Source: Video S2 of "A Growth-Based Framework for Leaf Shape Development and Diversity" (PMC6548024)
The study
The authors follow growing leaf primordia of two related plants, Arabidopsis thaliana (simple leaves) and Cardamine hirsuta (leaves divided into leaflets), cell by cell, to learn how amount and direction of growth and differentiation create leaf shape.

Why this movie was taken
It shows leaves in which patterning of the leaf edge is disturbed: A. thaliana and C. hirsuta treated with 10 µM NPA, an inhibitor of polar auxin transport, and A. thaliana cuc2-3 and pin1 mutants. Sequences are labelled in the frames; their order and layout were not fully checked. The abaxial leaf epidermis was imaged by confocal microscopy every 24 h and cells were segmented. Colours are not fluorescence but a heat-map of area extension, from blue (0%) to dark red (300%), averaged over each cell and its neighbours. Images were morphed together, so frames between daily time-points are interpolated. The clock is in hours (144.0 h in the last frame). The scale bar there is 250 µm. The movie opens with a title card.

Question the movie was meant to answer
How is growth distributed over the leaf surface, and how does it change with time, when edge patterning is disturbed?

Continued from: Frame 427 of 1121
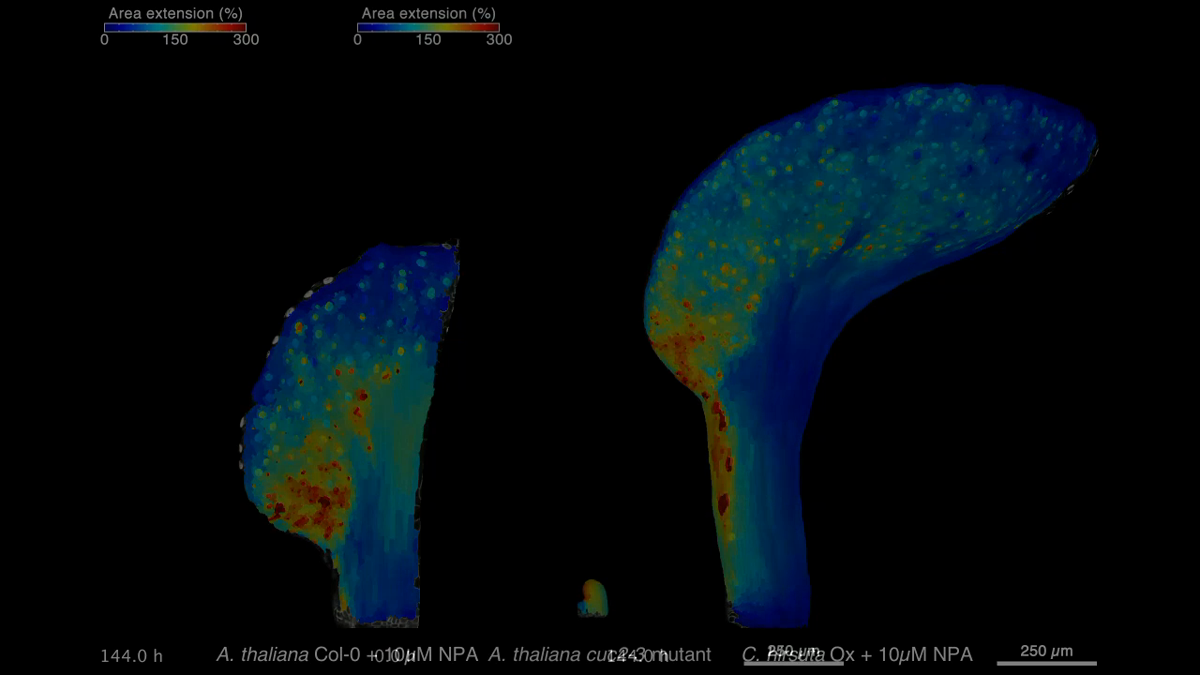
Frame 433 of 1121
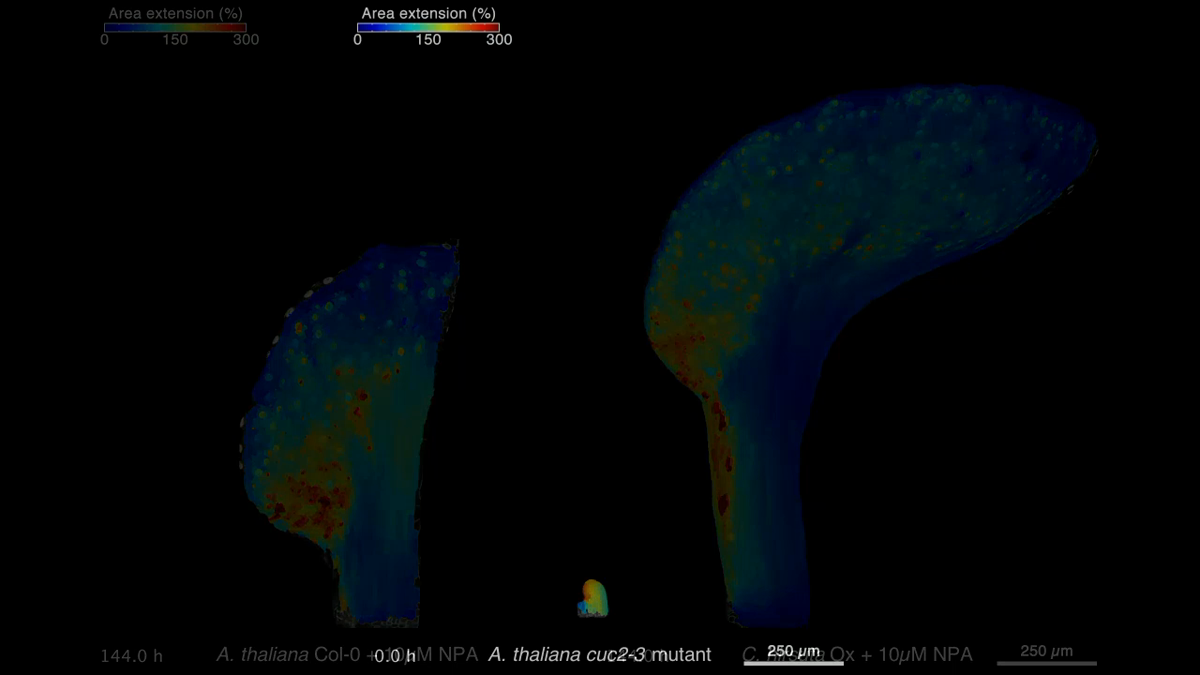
Neither the NPA-treated leaves nor the cuc2-3 primordium grew here: the former fade at 144 h while the mutant is held at 0.0 h, so the dimming is not further slowing.

The clearer mutant map refines my earlier reading. Its epidermis expands fastest along one upper flank, at roughly 200–230%, rather than evenly around the tip. Expansion is about 150–180% through the middle and lower along the opposite edge. The base of the primordium itself still expands at about 150%; only a small lobe beside it, probably a stipule, is much slower. The tip-base difference is therefore far weaker than in the NPA-treated primordia, perhaps because the mutant starts slightly larger than the Arabidopsis one or because the cells closest to the stem carry no values.

This mutant tests the edge pattern differently. NPA blocks auxin transport throughout the tissue, whereas cuc2-3 reduces a regulator that, in other work, is needed for PIN1 convergence and serration sinuses but leaves the transporters present. A similar later tip-to-base slowing with a smooth margin would make a drug side effect less likely.

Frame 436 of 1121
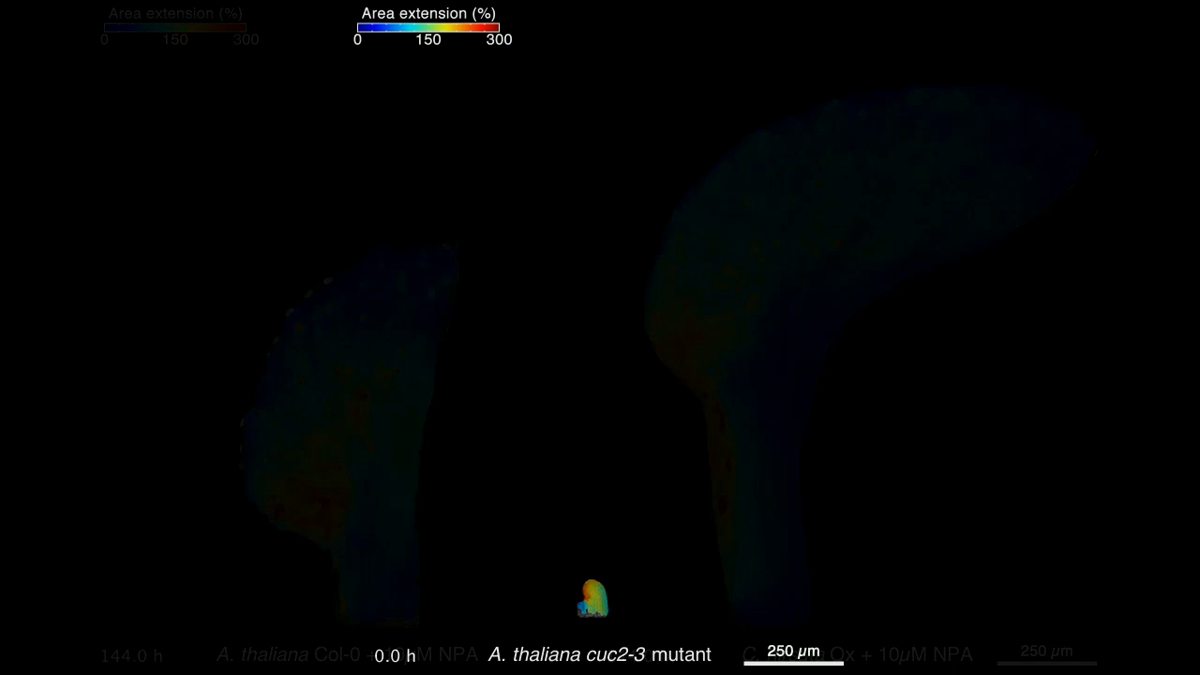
Neither the NPA-treated leaves nor the cuc2-3 primordium grew in this interval. The mutant is still held at 0.0 h, with the same fast upper flank and slow basal lobe, while the NPA-treated leaves fade from view at 144 h. The interval therefore adds no evidence on whether growth in the mutant will slow from tip to base.

The fairly fast base of this primordium, near 150%, should not be read as growth released by losing CUC2. Cells nearer the stem carry no values, and in other work CUC1 and CUC3 overlap with CUC2 in boundaries between organs and meristem; CUC3 also acts with CUC2 in the sinuses of leaf teeth (PMC11714755). Related factors could therefore still be restraining growth just below the mapped cells. The more specific test of CUC2 loss is the blade margin later on, where its absence should leave growth continuous along the edge, without slow sinuses between faster teeth.

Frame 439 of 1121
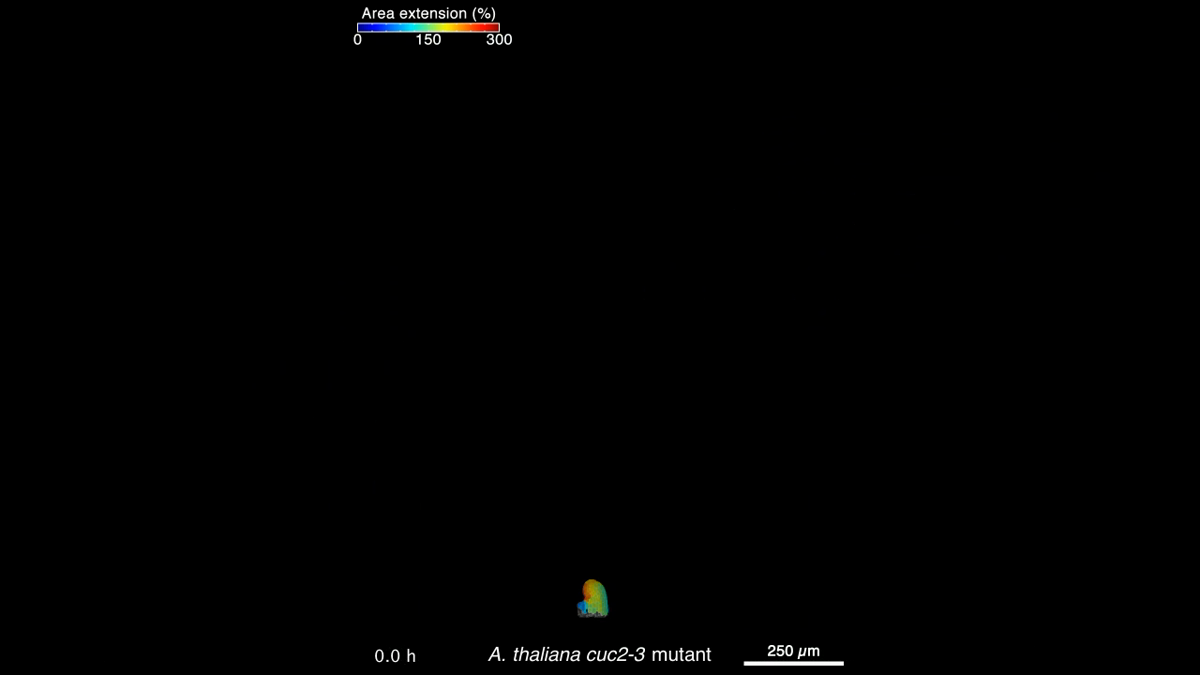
The cuc2-3 primordium has not grown: its clock remains at 0.0 h, and its fast upper flank and slower basal lobe are unchanged. The NPA-treated leaves have now vanished between sequences, which says nothing about their growth after 144 h.

The mutant's uneven starting map need not reflect the loss of CUC2. In other work on Arabidopsis, CUC2 shapes the margin mainly once the blade has begun to form teeth, and this primordium, still under 100 µm tall, is probably too young for that. One flank may expand faster because it is the early lamina, as probably happened in NPA-treated Arabidopsis, or because the leaf is seen partly from its side. If lamina growth is responsible, fast expansion should continue along that flank and broaden the blade as time advances.

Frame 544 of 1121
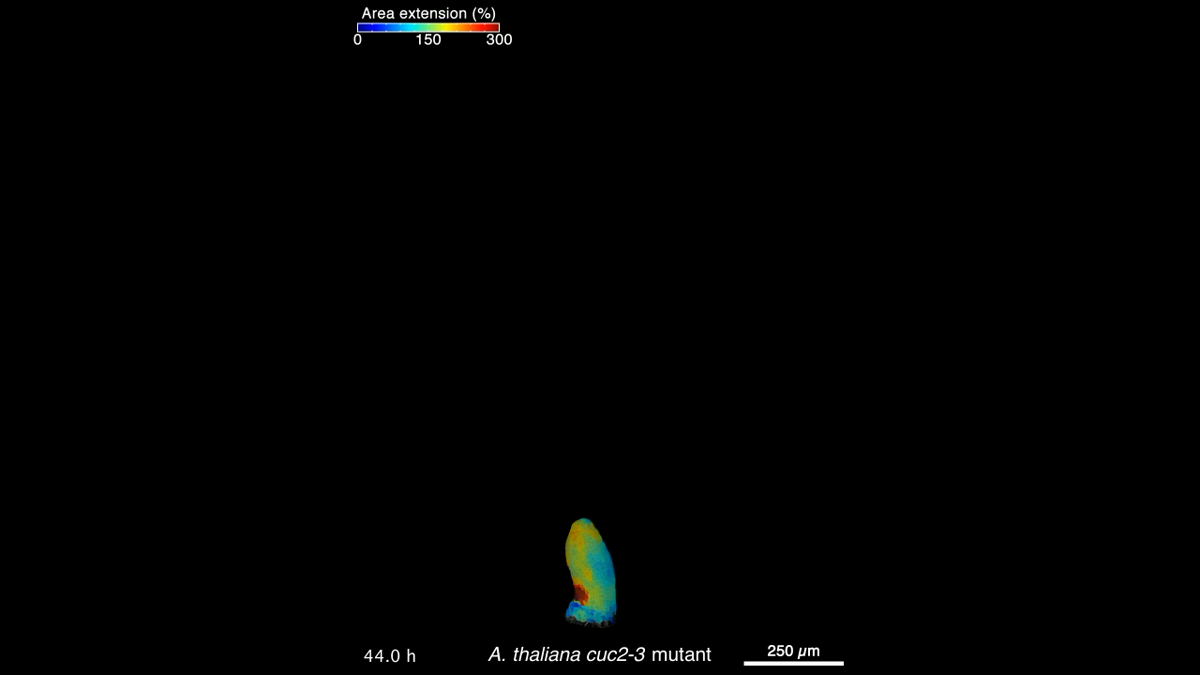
The cuc2-3 epidermis is moving its fastest growth from the upper flank to the blade base. Expansion stays high along that flank until about 26 h, with a small fast patch near the tip and another just above the stipule-like lobe. By 44 h the tip patch has gone and the extreme tip has slowed to roughly 120%, while the patch above the lobe has grown into a compact group of cells at 300% or more. The opposite side, probably the midrib, falls to about 80–120%.

The leaf lengthens from about 95 to 270 µm but only about doubles in width, so overall growth is mainly lengthwise. Persistent flank growth fits an early lamina, though broadening is still modest and a tilted view remains possible.

The basal focus resembles the fast proximal flank under NPA, suggesting that this part of the growth programme does not need full CUC2 activity. No tooth protrudes there, but a single focus cannot yet exclude one.

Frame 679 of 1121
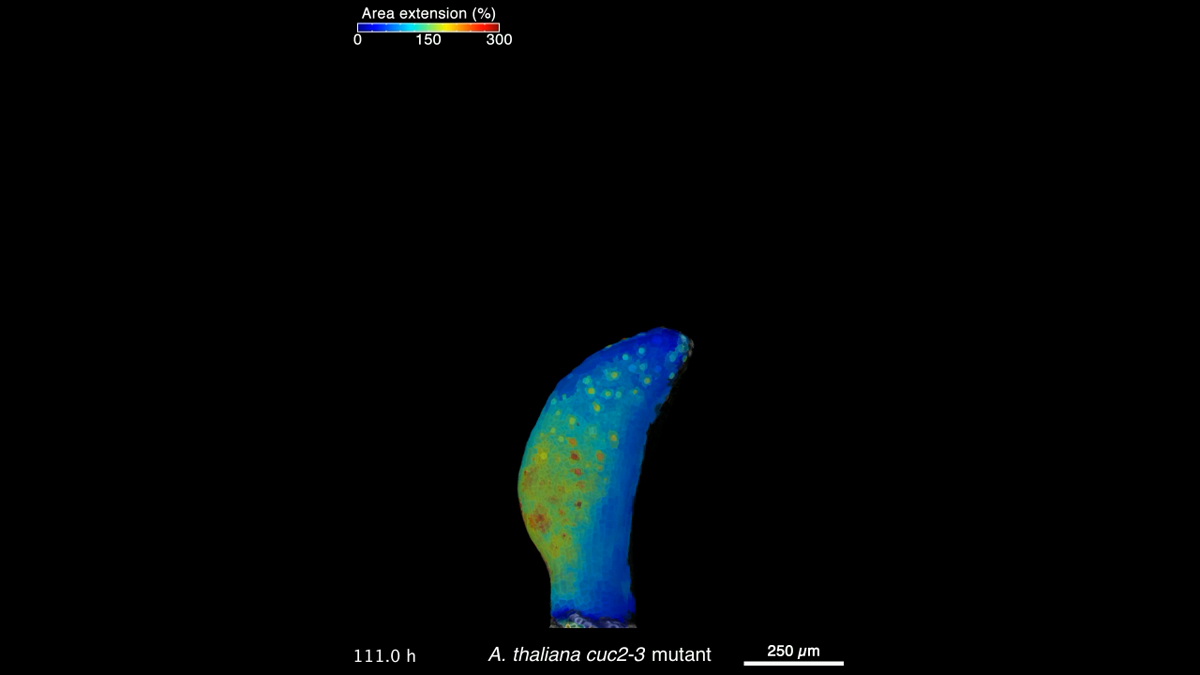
The cuc2-3 blade is broadening from one continuous growing flank while maturation advances from the tip. The fast basal focus lasts to about 77 h, stretching along the proximal edge, and the blade then bulges above a narrower petiole. It never becomes a tooth, although in the study's recording of untreated Arabidopsis a comparable basal focus already protrudes, with a sinus above it, on a leaf about 340 µm long. The smooth margin fits loss of the CUC2-dependent sinuses that separate teeth in wild type, and makes a drug side effect a less likely cause of the similar NPA pattern.

By 88–100 h the whole epidermis slows, the tip and midrib most. By 111 h the proximal blade has recovered to about 160–190%, with faster spots, while the tip and midrib stay near 50–75%. NPA-treated Arabidopsis showed a deeper dip, so it may be developmental or reflect shared culture conditions. The leaf now reaches about 750 µm.

Small, rounded fast cells appear first distally, then farther down the blade, probably stomatal-lineage cells still expanding as their neighbours mature. The bend toward the midrib fits unequal growth, but the cropped edge and leaf posture leave this uncertain.

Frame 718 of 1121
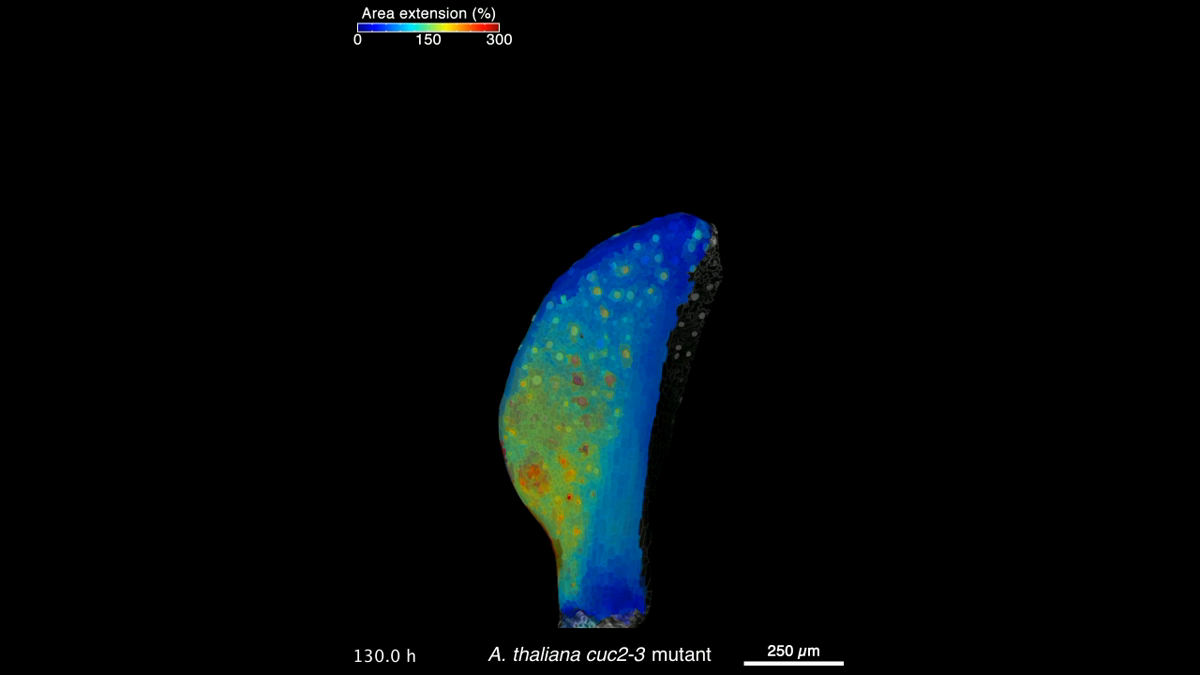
The cuc2-3 leaf keeps its growth in the proximal blade, where expansion peaks at about 180–220% near 118–121 h and then appears to ease as one daily map blends into the next. The tip and distal margin have slowed to roughly 50% and the midrib stays slow, so the blade widens and bulges more strongly above the petiole. A cluster near 300% persists close to the proximal edge, with no tooth beside it. The smooth contour continues to support loss of CUC2-dependent sinuses.

The leaf lengthens from about 750 to 1050 µm, but part of this is straightening of its curved tip after 121 h. A strip of epidermis without growth values also comes into view beyond the midrib side. The bend toward the midrib that I linked to unequal growth was therefore probably in large part posture or a partial view of the leaf.

Scattered round cells still outpace their neighbours farther down the blade, and similar cells dot the unmapped strip, consistent with a stomatal lineage.

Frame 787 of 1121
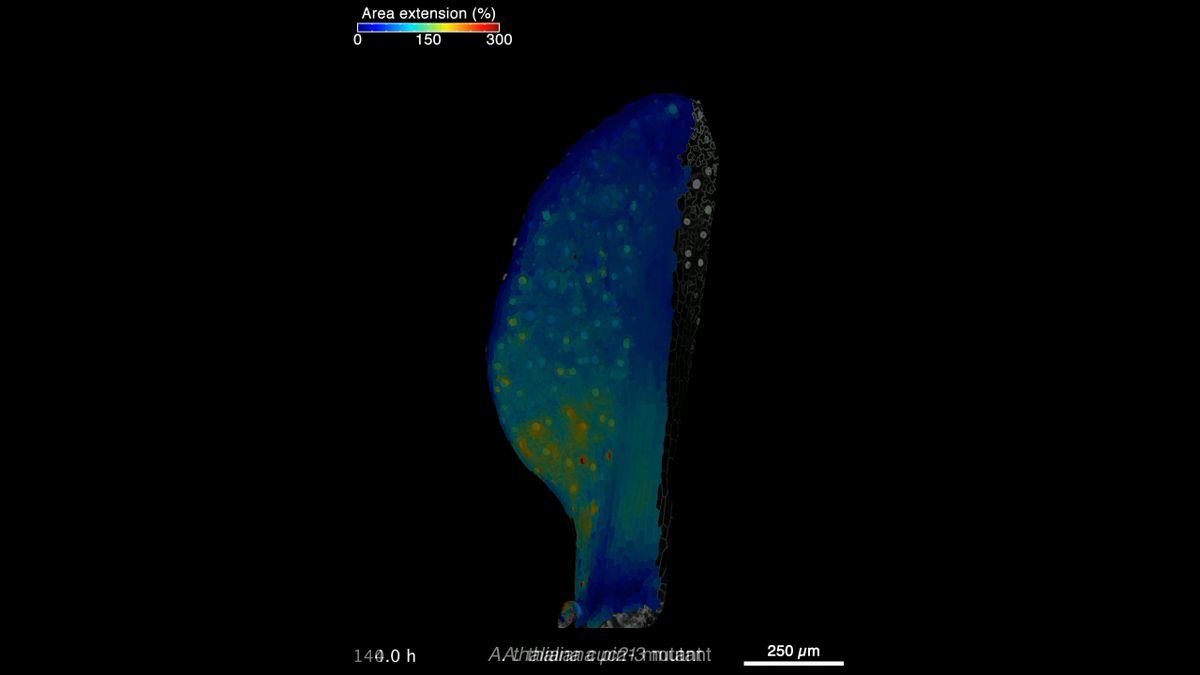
The cuc2-3 leaf ends with its fast growth confined to the blade base (about 150–210%), while mid-blade cells slow to roughly 80–130% and the tip and distal margin to about 40% or less. The leaf still lengthens from about 1050 to 1340 µm by 144 h, with a smooth visible margin. The proximal midrib and upper petiole meanwhile rise to about 100%, much as the midrib did in NPA-treated Arabidopsis; this late elongation thus appears under both disturbances. In the study's recording of untreated Arabidopsis the midrib side has instead fallen to about 40% by 144 h, so the elongation may be prolonged here, unless the leaves simply differ in stage.

Cell shape now supports maturation as the cause of the slowing: in the unmapped strip, distal cells have the lobed, interlocking outlines of differentiating pavement cells, whereas cells farther down are long and narrow, as expected over a midrib or petiole. Distal round cells outpace their neighbours only slightly, so the probable stomatal lineage also seems to be finishing expansion there.

A second primordium, labelled pin1 and roughly 70 µm tall, is just appearing as cuc2-3 fades; its growth map cannot yet be judged.

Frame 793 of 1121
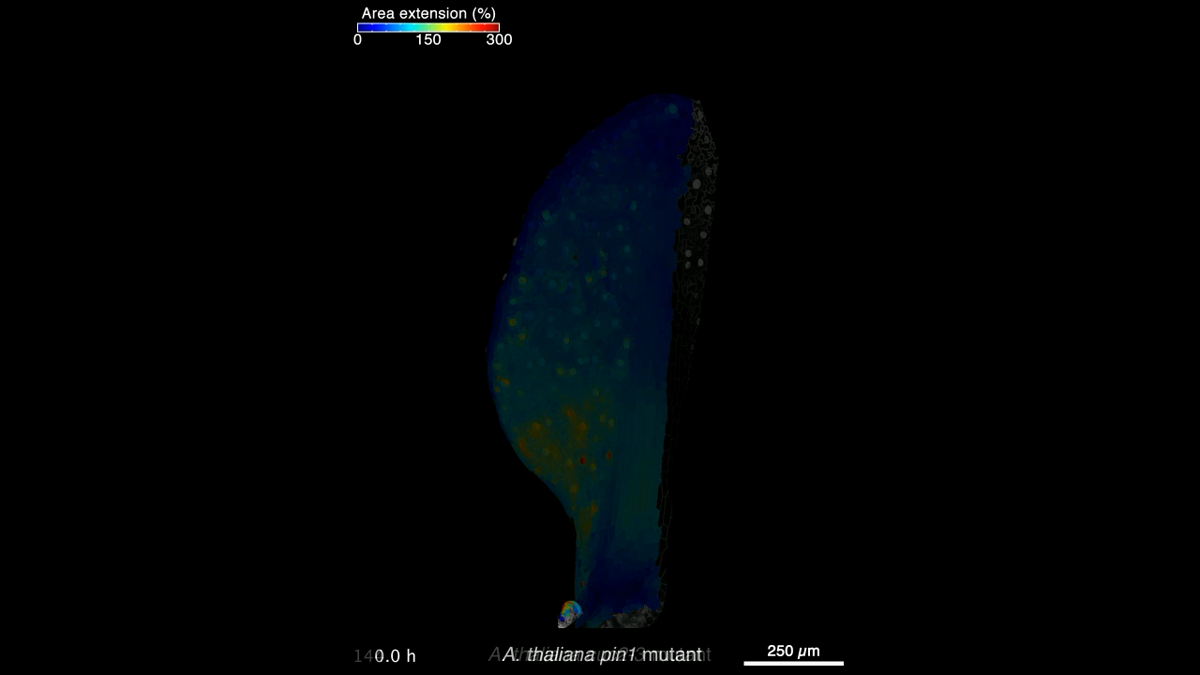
Neither Arabidopsis mutant grew here: the cuc2-3 leaf only fades at 144 h, so its dimming is not further slowing, while the pin1 primordium is held at 0.0 h. The pin1 epidermis, roughly 65 µm tall, now shows enough of its map to suggest that expansion is already fast in parts of the upper primordium and lower along one side. Basal cells include some without values, so a slow base cannot yet be claimed.

That this primordium exists is itself informative. In other work, pin1 inflorescence meristems largely fail to make flowers, yet the vegetative meristem still produces leaves, often misplaced or fused and with smooth margins. Initiation thus does not strictly need PIN1 at this stage, probably because other routes still distribute auxin. Here a single carrier is lost, whereas NPA inhibits several PINs, so a similar later pattern would tie the smooth margin more specifically to PIN1-dependent transport.

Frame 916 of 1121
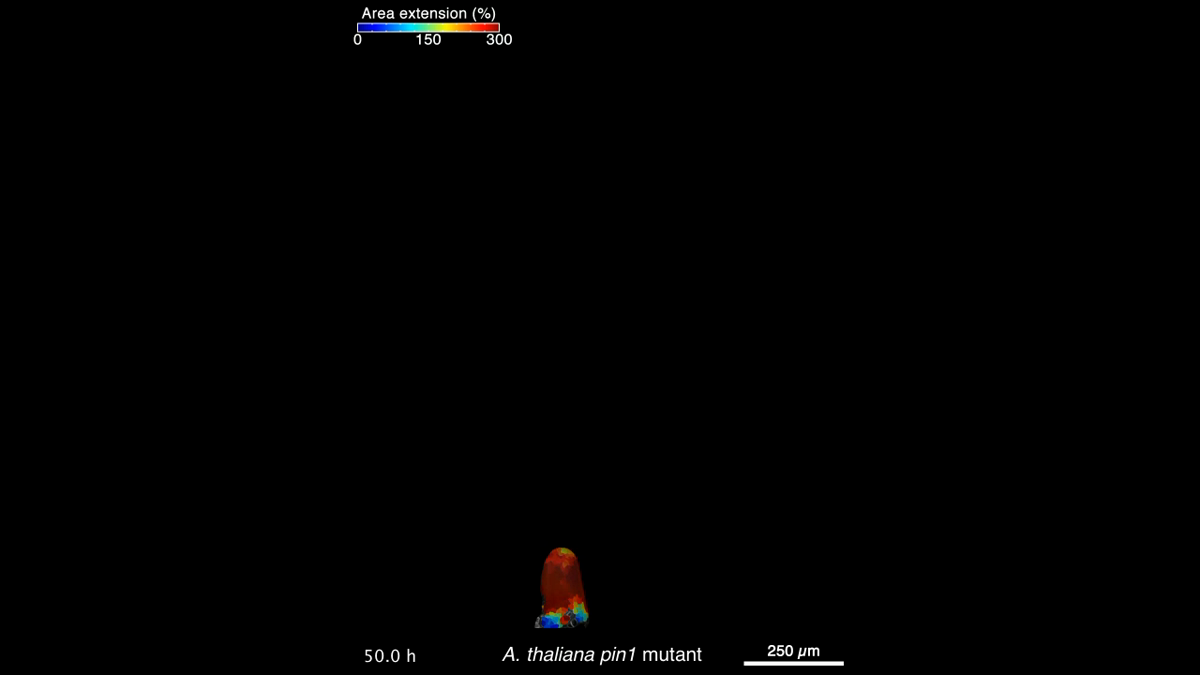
The pin1 epidermis has switched from uneven expansion to very fast growth across almost the whole blade, so losing this carrier does not prevent vigorous early growth. At 29 h the tip and one flank lead at roughly 200–270%, while the opposite flank and base lag. By 50 h most of the blade reads at or above 300%, equivalent to area doubling about every 12 h or faster, and the visible epidermis did enlarge about 3.7-fold between 24 and 48 h. The primordium lengthens from roughly 70 to 120 and then 200 µm, about threefold, while its width only doubles, so growth is more lengthwise than lateral.

Two slower regions remain. A small cap at the extreme tip, near 150–180%, may mark the first distal maturation, while a basal band mostly below 150% now establishes the slow base I could not claim earlier. This tip-base difference therefore does not require PIN1, though other PINs may contribute. Unlike NPA-treated Arabidopsis and cuc2-3, pin1 shows no clearly slower midrib yet, perhaps reflecting its stage or viewing angle. The smooth outline is still too young to test margin patterning.

